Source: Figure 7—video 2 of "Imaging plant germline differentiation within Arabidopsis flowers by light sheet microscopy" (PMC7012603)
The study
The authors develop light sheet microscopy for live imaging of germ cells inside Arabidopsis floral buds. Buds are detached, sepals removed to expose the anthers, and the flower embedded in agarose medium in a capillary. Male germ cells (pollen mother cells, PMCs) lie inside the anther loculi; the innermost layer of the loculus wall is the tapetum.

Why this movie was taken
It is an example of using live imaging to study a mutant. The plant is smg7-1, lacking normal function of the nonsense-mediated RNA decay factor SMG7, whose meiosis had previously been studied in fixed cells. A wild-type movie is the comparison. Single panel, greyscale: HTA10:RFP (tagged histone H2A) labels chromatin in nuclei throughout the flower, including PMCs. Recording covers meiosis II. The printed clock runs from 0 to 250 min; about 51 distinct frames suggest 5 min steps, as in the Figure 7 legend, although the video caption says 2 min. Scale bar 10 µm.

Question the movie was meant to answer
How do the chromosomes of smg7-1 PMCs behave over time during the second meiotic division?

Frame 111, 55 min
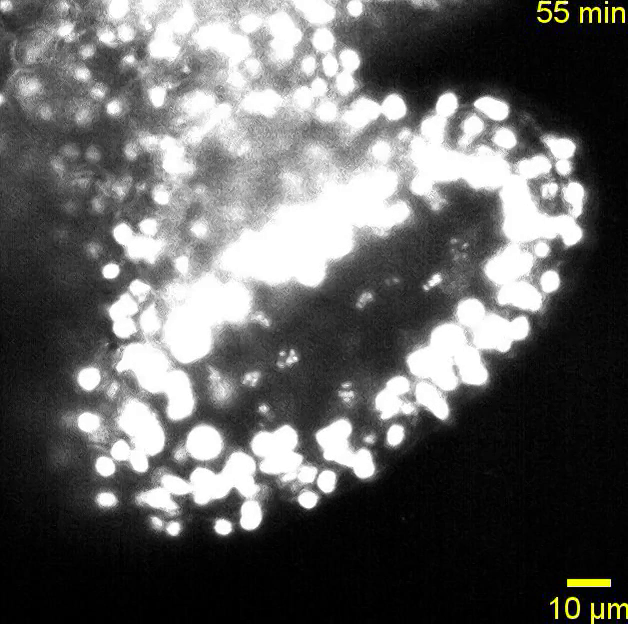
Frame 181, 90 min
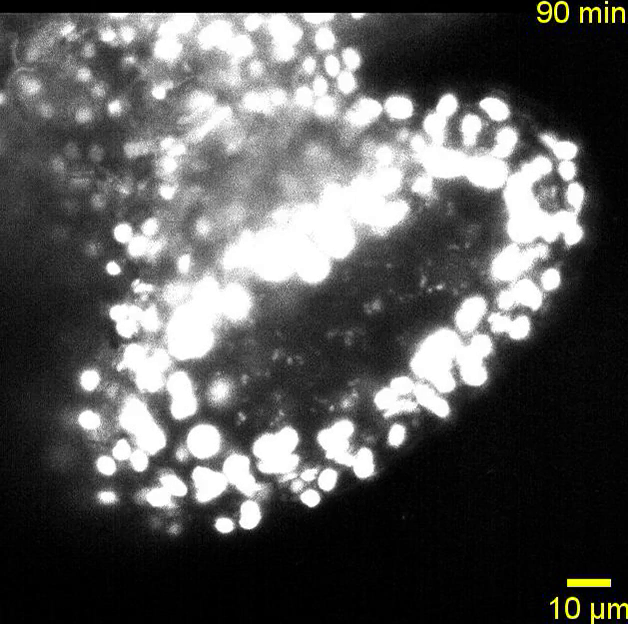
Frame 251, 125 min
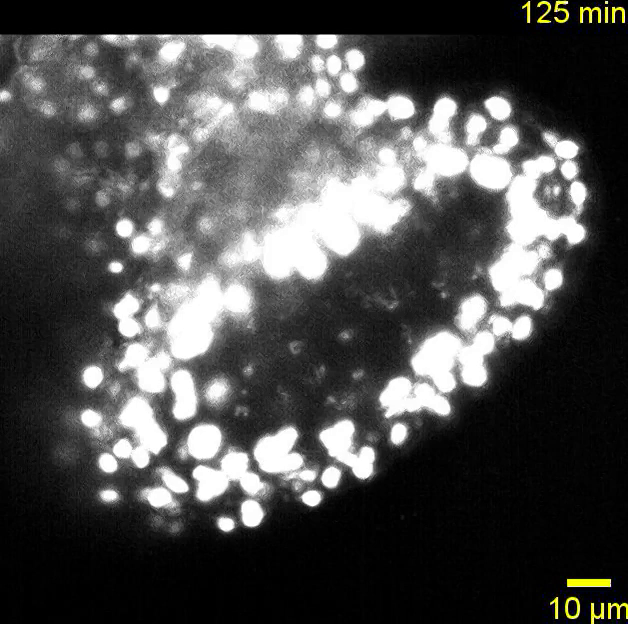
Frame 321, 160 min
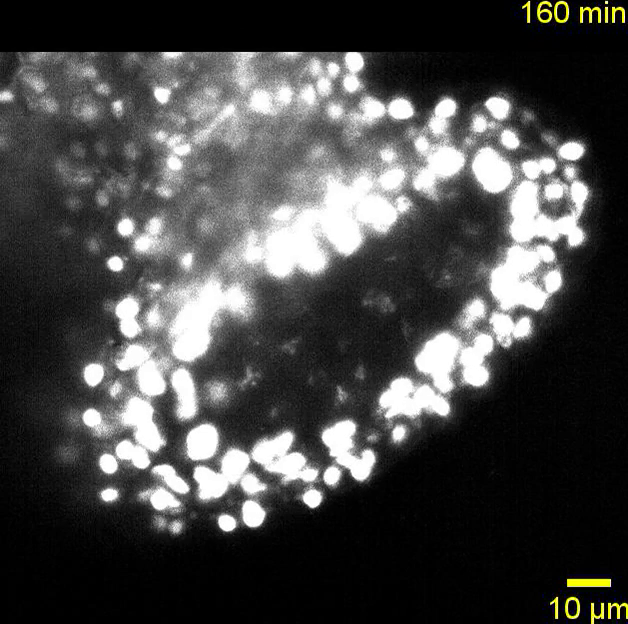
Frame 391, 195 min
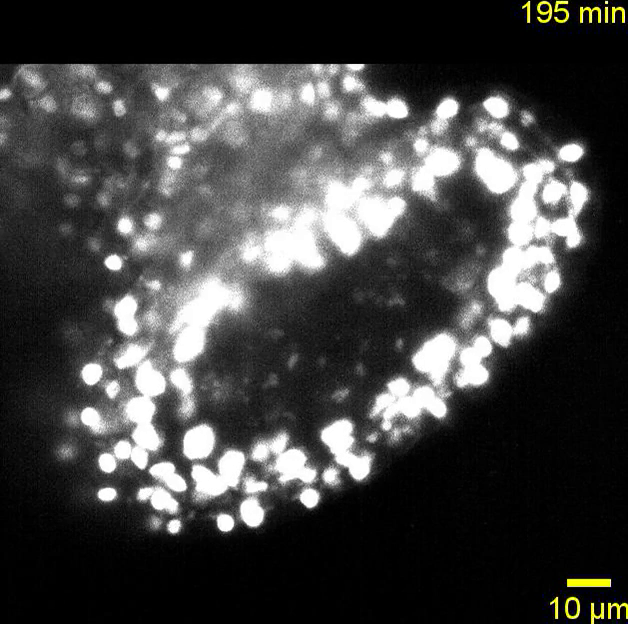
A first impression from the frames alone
Regathered chromatids return close to the sites of the earlier metaphase II clusters. At 155-170 min at least three irregular clusters lie where metaphase II clusters lay at 55-60 min (by eye, within about 1-4 µm). In between, at 70-110 min, those sites held dispersed specks and rows. The group showing about five dots at 185 min is again at one of these sites. By inference, each half of a PMC may keep a spatial frame, such as a rebuilt spindle or the organelle-free domain around it, that draws both sets of anaphase II products back together. This would be meiotic restitution rather than random drift. The larger clusters (about 4-7 µm) and roughly halved group number fit this, but both could also come from focus. This goes beyond 'chromatids regroup', because it says where they go.

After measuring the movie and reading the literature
Scattered chromatids regroup; special return not shown
In one anther lobe of a plant mutant that cannot finish meiosis, scattered chromosomes gather again into loose groups, and three or four of ten earlier chromosome positions then have a group close by, but that is barely more than chance and a normal plant shows equal overlap with no regathering.

In this smg7-1 loculus, chromatids separate at about 65 min, form compact sets at 70-75 min, scatter, and at 140-170 min form looser groups. The claim is that these groups return to where metaphase II clusters stood, so that each half-cell rebuilds its undivided set. A proper test needs three dimensions and a spindle marker; neither exists here, as the movie is a partial projection.

Some matches are real. After drift correction, three proximal groups at 170 min lie 0.5, 1.2 and 2.1 µm from metaphase sites. Counting all sites, 3, 4, 2 and 3 of 10 have a group within 2.1 µm at 155, 160, 165 and 170 min, against 1.2-1.5 expected. Pooled, it is 6 of 10 against 2.8 (P 0.075). Whole-map similarity is above displaced copies at 155-170 min (r 0.25). That is the best case for the claim.

Four results speak against a special return. First, similarity is higher at 90-100 min (0.41), when chromatids still look scattered, and is not significant at 175-185 min. Second, late groups are predicted as well by the anaphase-product positions as by metaphase sites (weights 0.22 and 0.23), and those two maps are nearly unrelated. Third, wild-type tetrads, which never regather, overlap their own metaphase II map at 0.40-0.27 from 98 to 134 min, so 0.25 needs no return, although there the overlap decays steadily. Fourth, the other smg7-1 movie shows only a brief overlap, no greater than with its telophase positions.

Does a regrouped cluster hold both products? Unresolved. Median signal in a 4 µm disc halves at anaphase, as it should, and late groups are at about that level, but total signal also fell by a third. I therefore do not use it for or against. Group number falls only from 16-20 to 13-14, reaches 10 at 185 min and rises again by 195-215, which fits poorly with stable restitution.

Staging as metaphase II follows the authors and is favoured by spacing and nuclear size, though cluster density is lower than expected.

By inference, confined cells with repeated recondensation or spindle attempts explain this. Such cycles, with unequal chromatin sharing and polyads, are filmed in smg7-6 (PMC8509889). The source paper calls this state an arrest in irregular anaphase II; its figure stops at 65 min after prometaphase II. Regrouping is seen in one loculus here; its cause is untested, and preferential return is not established.

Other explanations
1. Active return of both products to the metaphase II site (restitution). For: r 0.25 at 155-170 after 0.04 at 115-125; 3 of 5 close-up sites refill; late signal divided by total signal would allow more than one product. Against: no preference over product sites, stronger overlap at 90-100 min, lapse at 175-185, wild-type control, 2 of 5 close-up sites not refilled, and more groups again at 195-215 min. About 10%.
2. Projection or focus coincidence. For: partial projection; most single-time site counts are compatible with chance. Against: the whole-map test at 155-170. About 15%.
3. Misstaging (55 min clusters are metaphase I). For: density 7.0-7.8 per 1000 µm² is below video 3 metaphase I (8.5-9.7) and II (about 11 at 125 min), and it nearly doubles at 65 min; in one video 3 frame set (55 min) metaphase I spacing is also only 8.5 µm. Against: spacing 7.7-8.9 µm vs 13-14 µm in video 3 metaphase I at 45-50 min and 8.3 in metaphase II; starting nuclei 5.6-6.4 µm, nearer video 3 interkinesis (4.9-5.7) than diakinesis (7.7); cluster diameter 4.0-4.4 µm lies between (5.0-5.4 and 3.5); no interkinesis nuclei follow. Not fully excluded; about 10%, overlapping the others.
4. Drift: excluded as the main cause.

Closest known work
PMC8509889 (opened) is nearest: smg7-6 PMCs, filmed with tubulin, show up to four additional spindle cycles and chromatin condensation/decondensation after meiosis II, with unequal chromatin distribution and polyads. Same: renewed chromosome gathering after meiosis II in an smg7 mutant. Differs: allele, marker, telophase II is reached, no positions compared. Left as new: only the 2D positional comparison in one smg7-1 loculus, which did not establish a special return.
PMC13284301 (opened): smg7-6 extra divisions, rescued by eif4a1; no positions.
PMC7012603 (source, opened).
Abstract only: PMC4752240 (TDM1), PMC7181631 (heat-induced second-division restitution), PMC5853252 (JASON organelle band; loss gives unreduced pollen).

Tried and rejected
The random-point control suggested return but ignored cell layout and rival reference sites. The displaced-map control kept an effect at 155-170 and also at 90-100. Split loculus: proximal r 0.29 (P<0.01), distal 0.16 (P 0.09) at 155-170. The four-brightest-cluster signal test is withdrawn as evidence for 'half content': it failed to show the known halving at anaphase (20k to 16k). The median version with a 4 µm disc does show it, but general signal loss leaves the late value ambiguous. The map method detects known persistence: interkinesis nuclei vs metaphase sites r 0.53-0.75, wild type 0.71. A check gave no output and was rerun as a check.

